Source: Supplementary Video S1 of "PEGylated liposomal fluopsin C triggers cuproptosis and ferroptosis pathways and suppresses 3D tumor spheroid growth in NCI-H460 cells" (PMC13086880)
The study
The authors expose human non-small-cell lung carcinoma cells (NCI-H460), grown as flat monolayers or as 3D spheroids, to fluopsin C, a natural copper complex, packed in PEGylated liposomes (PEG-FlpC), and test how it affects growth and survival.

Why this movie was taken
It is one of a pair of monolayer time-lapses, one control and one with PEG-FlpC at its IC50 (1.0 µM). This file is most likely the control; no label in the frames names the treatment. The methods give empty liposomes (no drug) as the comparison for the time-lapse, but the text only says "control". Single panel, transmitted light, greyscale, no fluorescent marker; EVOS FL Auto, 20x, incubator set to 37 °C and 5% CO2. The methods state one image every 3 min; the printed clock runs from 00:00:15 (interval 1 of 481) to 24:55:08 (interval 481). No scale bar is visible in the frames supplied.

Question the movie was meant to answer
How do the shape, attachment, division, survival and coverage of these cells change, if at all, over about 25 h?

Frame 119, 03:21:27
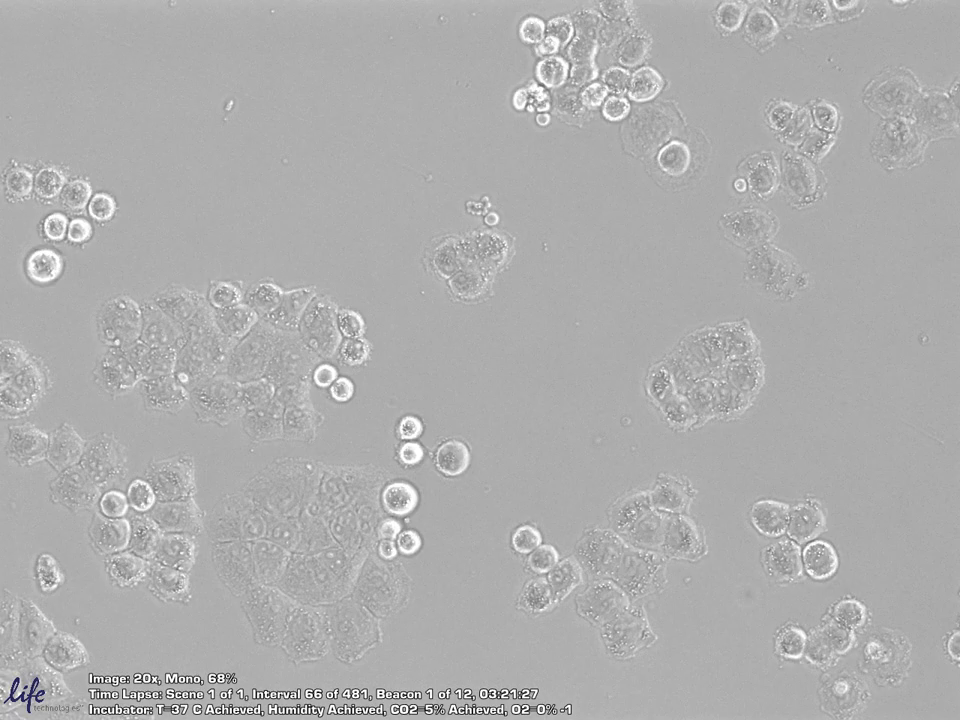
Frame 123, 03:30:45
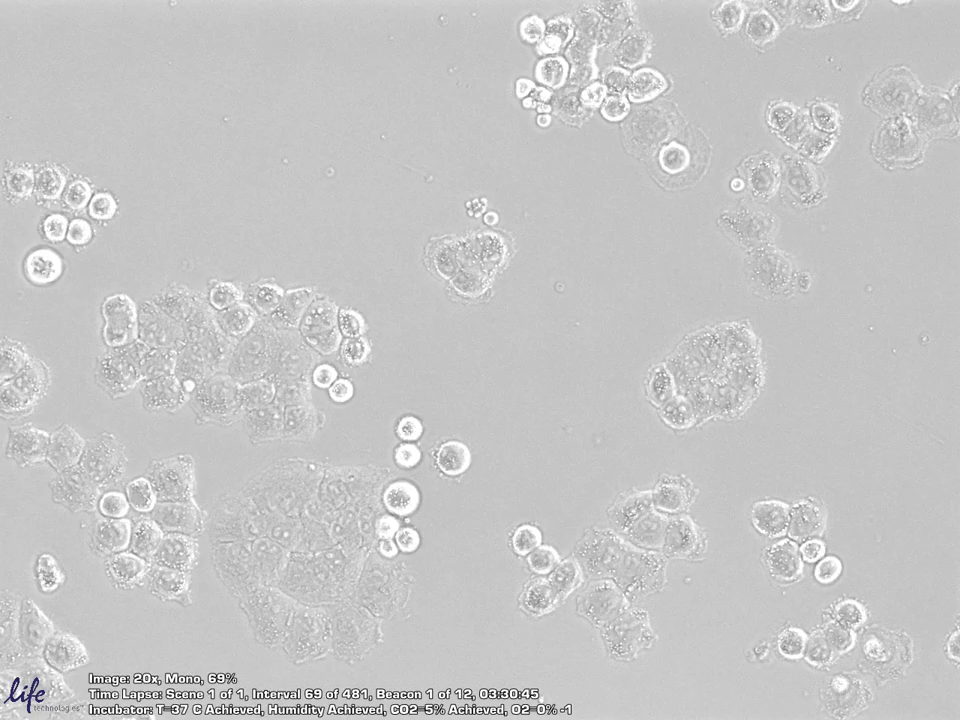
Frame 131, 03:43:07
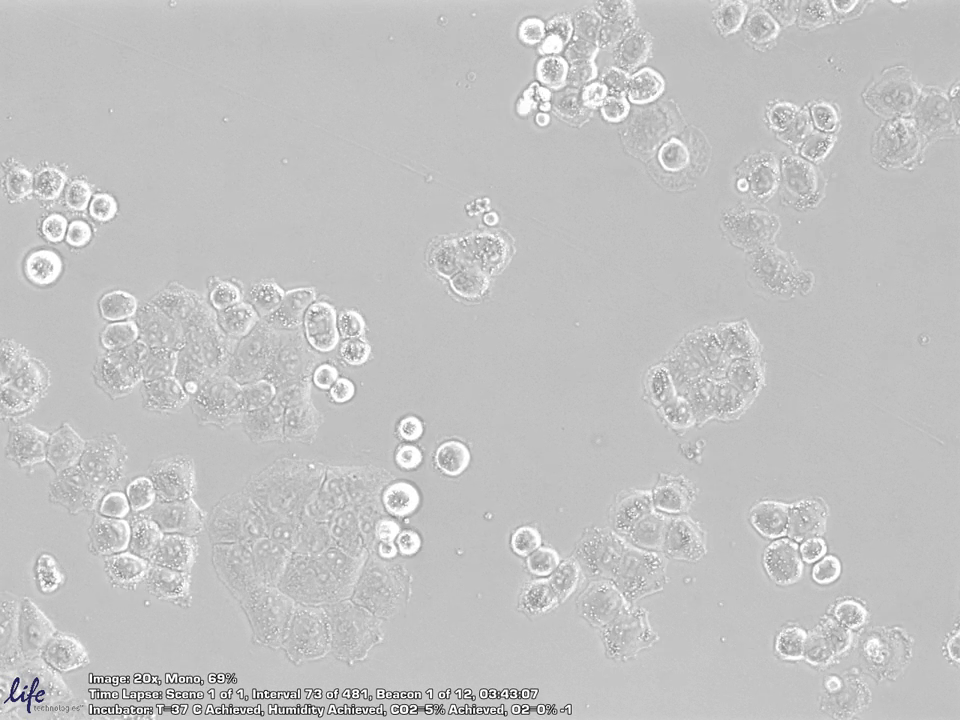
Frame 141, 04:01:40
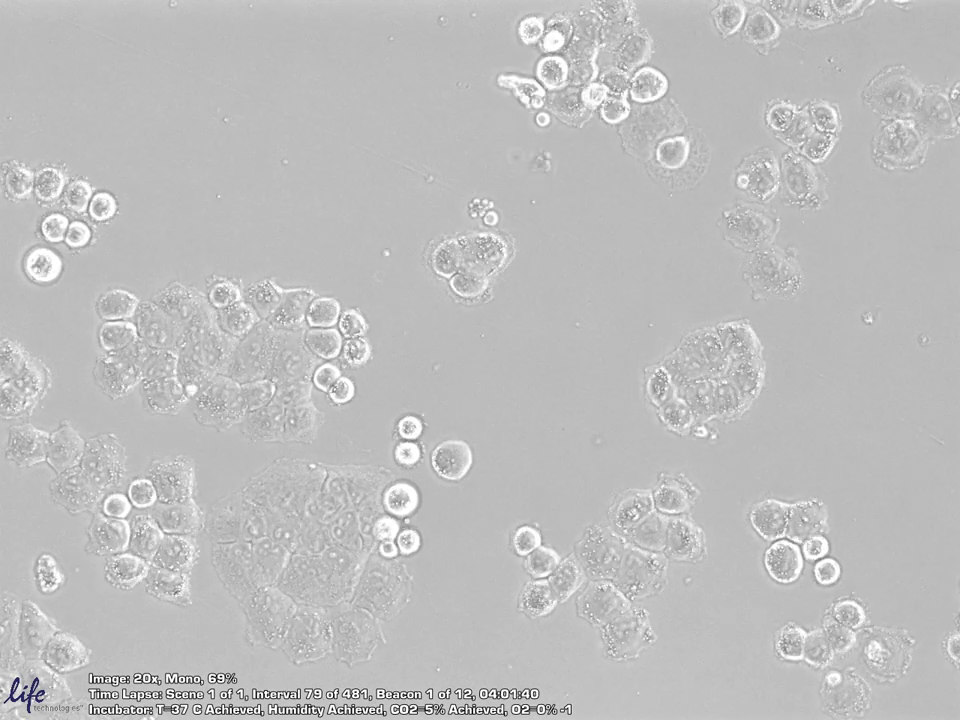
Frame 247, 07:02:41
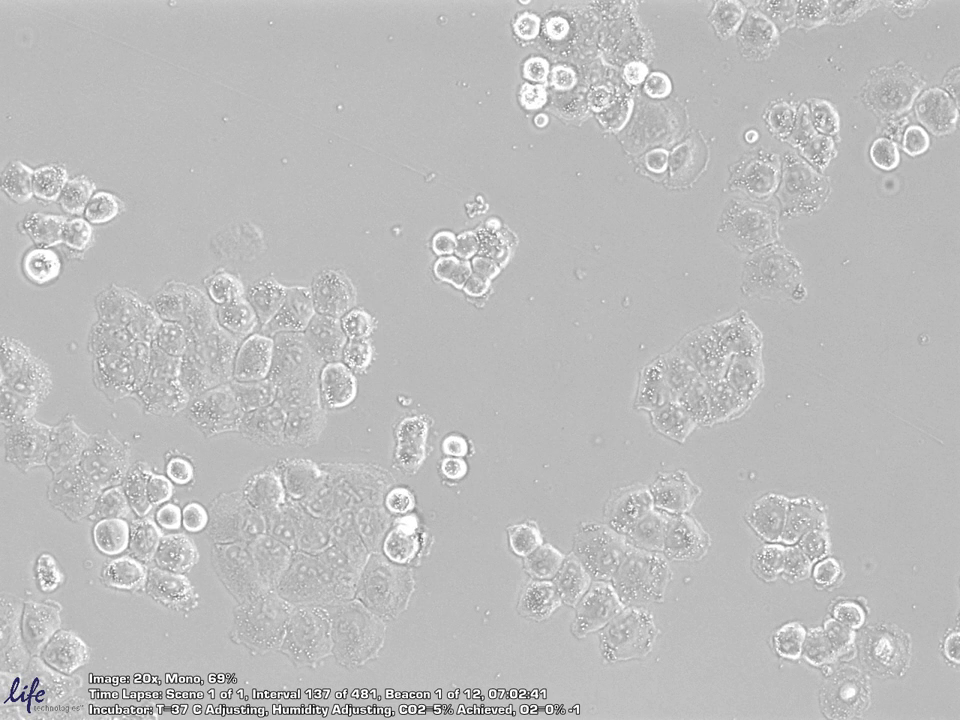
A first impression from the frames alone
Separate sisters return to one shared outline in three neighbouring sets over the same roughly two hours. Seen: the rim pair and the upper isolated pair are clearly separate round daughters at frames 55-141, and the three bodies are separate from about frame 87. Between frames 149 and 223 all three sets lose their gaps: the rim pair becomes one oval, the isolated pair a peanut, and the three bodies one smooth mass. The rim pair shows two compartments again by frames 494-568, and the isolated pair keeps two nucleus-like spots in an elongated unit. At least some of this is therefore reversible and not loss of a daughter. Known: sisters can stay joined by a midbody bridge for hours, and cytokinesis can regress if abscission fails. Inference: a delayed contractile or cadherin-driven compaction step follows mitosis, or bridges pull sisters back. The shared timing despite different birth times could be chance or a local cue. The notes treat these sets separately, each as possible failed abscission.

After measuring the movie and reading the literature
Sister cells mostly flatten together, not fuse
Newly divided lung-cancer sister cells that seem to merge again are, in the two simple pairs, flattening against each other with the border later plain to see; one abnormal three-way division may have truly rejoined, which is a known kind of event.

What cannot be tested comes first: this is unlabelled transmitted light, so neither fusion, abscission nor any pulling force can be shown. What can be asked is whether the sister cells end as one body or two.

A dividing attached cell rounds up, splits, and its daughters flatten again side by side. In the rim pair and the isolated upper pair, two bright balls become an oval and a peanut by f185-223, with no drift or repeated frames to blame. What is lost is the bright halo at the gap. In the rim oval a granular dividing line is seen in most frames from f165 and is sharp from f421. In the isolated pair a cross-line is seen at f217-223, is weak at f235-350, and is plain from about f469. Both end with a border and a nucleus-like compartment on each side. Two of two named pairs are therefore two bodies at the end; the first reader's reversal is mostly a change in visibility. The weak stretch in the isolated pair is the main point against this.

I then measured gap contrast against age in seven easily followed pairs. It fell lastingly below half in six, at 1.7-6.1 h after division (mean 3.5, SD 1.5). The seventh, at the right edge, kept its contrast for 7.2 h, so fading is common but not universal. All seven stayed two bodies as far as viewed. The shared window needs no local signal: the named sets were born within about an hour, and their loss times (about 4.0, 5.1 and 5.9 h on the clock) are no tighter than the scatter of ages. With three sets, a cue is not ruled out. In the other movie one group of four daughters also came to abut, while another set stayed round.

The paper itself names 'post-division spreading and adhesion' in the control video. Figures 1-3 and Supplementary Fig. 1 show no division sequence.

The three-body set is one separate event. The mother splits three ways at f81-87, the products stay separate for about three hours, and between f203 and f211 they fall into one outline. Late in the film a large flat cell holds several nucleolus-like bodies and an equivocal border. Fusion and unresolved overlap are about equally likely. The nearest opened paper reports tripolar furrowing with daughter fusion in NCI-H460 lacking integrin alpha5; another describes spontaneous tripolar mitosis with cytokinesis failure in MCF10A.

Verdict: gap loss confirmed in three of three sets; return to one body not supported in the two pairs and open in the third; synchrony, contraction and bridges not supported.

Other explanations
1. Failed abscission or regression in the two pairs: against, borders and two compartments to the end, 2 of 2. For, isolated pair's abrupt gap loss and weak border f235-350. About 6%. A retained thin bridge cannot be excluded without a marker and does not change the reading.
2. Active contraction or bridges pulling sisters back: the bodies were touching or nearly so throughout and the patches spread, with ruffling edges; neither force nor bridge was tested. About 6% as main cause.
3. Shared local cue for timing: against, births within about 1 h and loss times no tighter than age scatter; the 'right' pair, in the same patch but born about 3 h later, loses its gap at about 10.9 h on the clock. With three sets this is weak. About 5%.
4. Overlap or focus: contributes to the rim pair at f141-161; for the three-body set about 45% (one body is out of focus and above).
5. Drift, splice, repeated frames: excluded for the window.

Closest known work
PMC3742740 (opened, passages read), nearest for the tripolar set: NCI-H460 on fibronectin; after integrin-alpha5 depletion, 'tripolar or bipolar furrowing and finally daughter cells fusing together in telophase'; control silenced cells separate in under 30 min. Same: cell line, tripolar furrow, possible rejoining. Differs: induced, and at telophase rather than about 3.5 h later.
PMC13325660 (opened, passages read): spontaneous tripolar mitosis in MCF10A at about 1-2%, with cytokinesis failure during or after it giving polyploid cells, supported by live imaging. Differs: cell line and nuclear dyes.
PMC13086880 (source, opened): names post-division spreading and adhesion in this video.
PMC6721694 (opened, passages read): fusion of cell pairs in heated cancer cells; spontaneous 0.2-0.4%.
PMC7614879 and PMC2289843 (search openings only): respreading after mitosis; multipolar cancer mitoses.
LEFT AS NEW: at most one unconfirmed case of late rejoining after a spontaneous tripolar division in NCI-H460.

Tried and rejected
Automatic solidity and area and neck-ratio with a two-cluster axis failed or swapped axis when cells flattened; replaced by hand-set axes. First P6 crop was misplaced, redone in a check. Nucleus counting in the merged three-body cell was not secure. My first draft counted six pairs; adding the right-edge pair gave a counterexample to universal gap loss. A full scan for other tripolar divisions was not run.

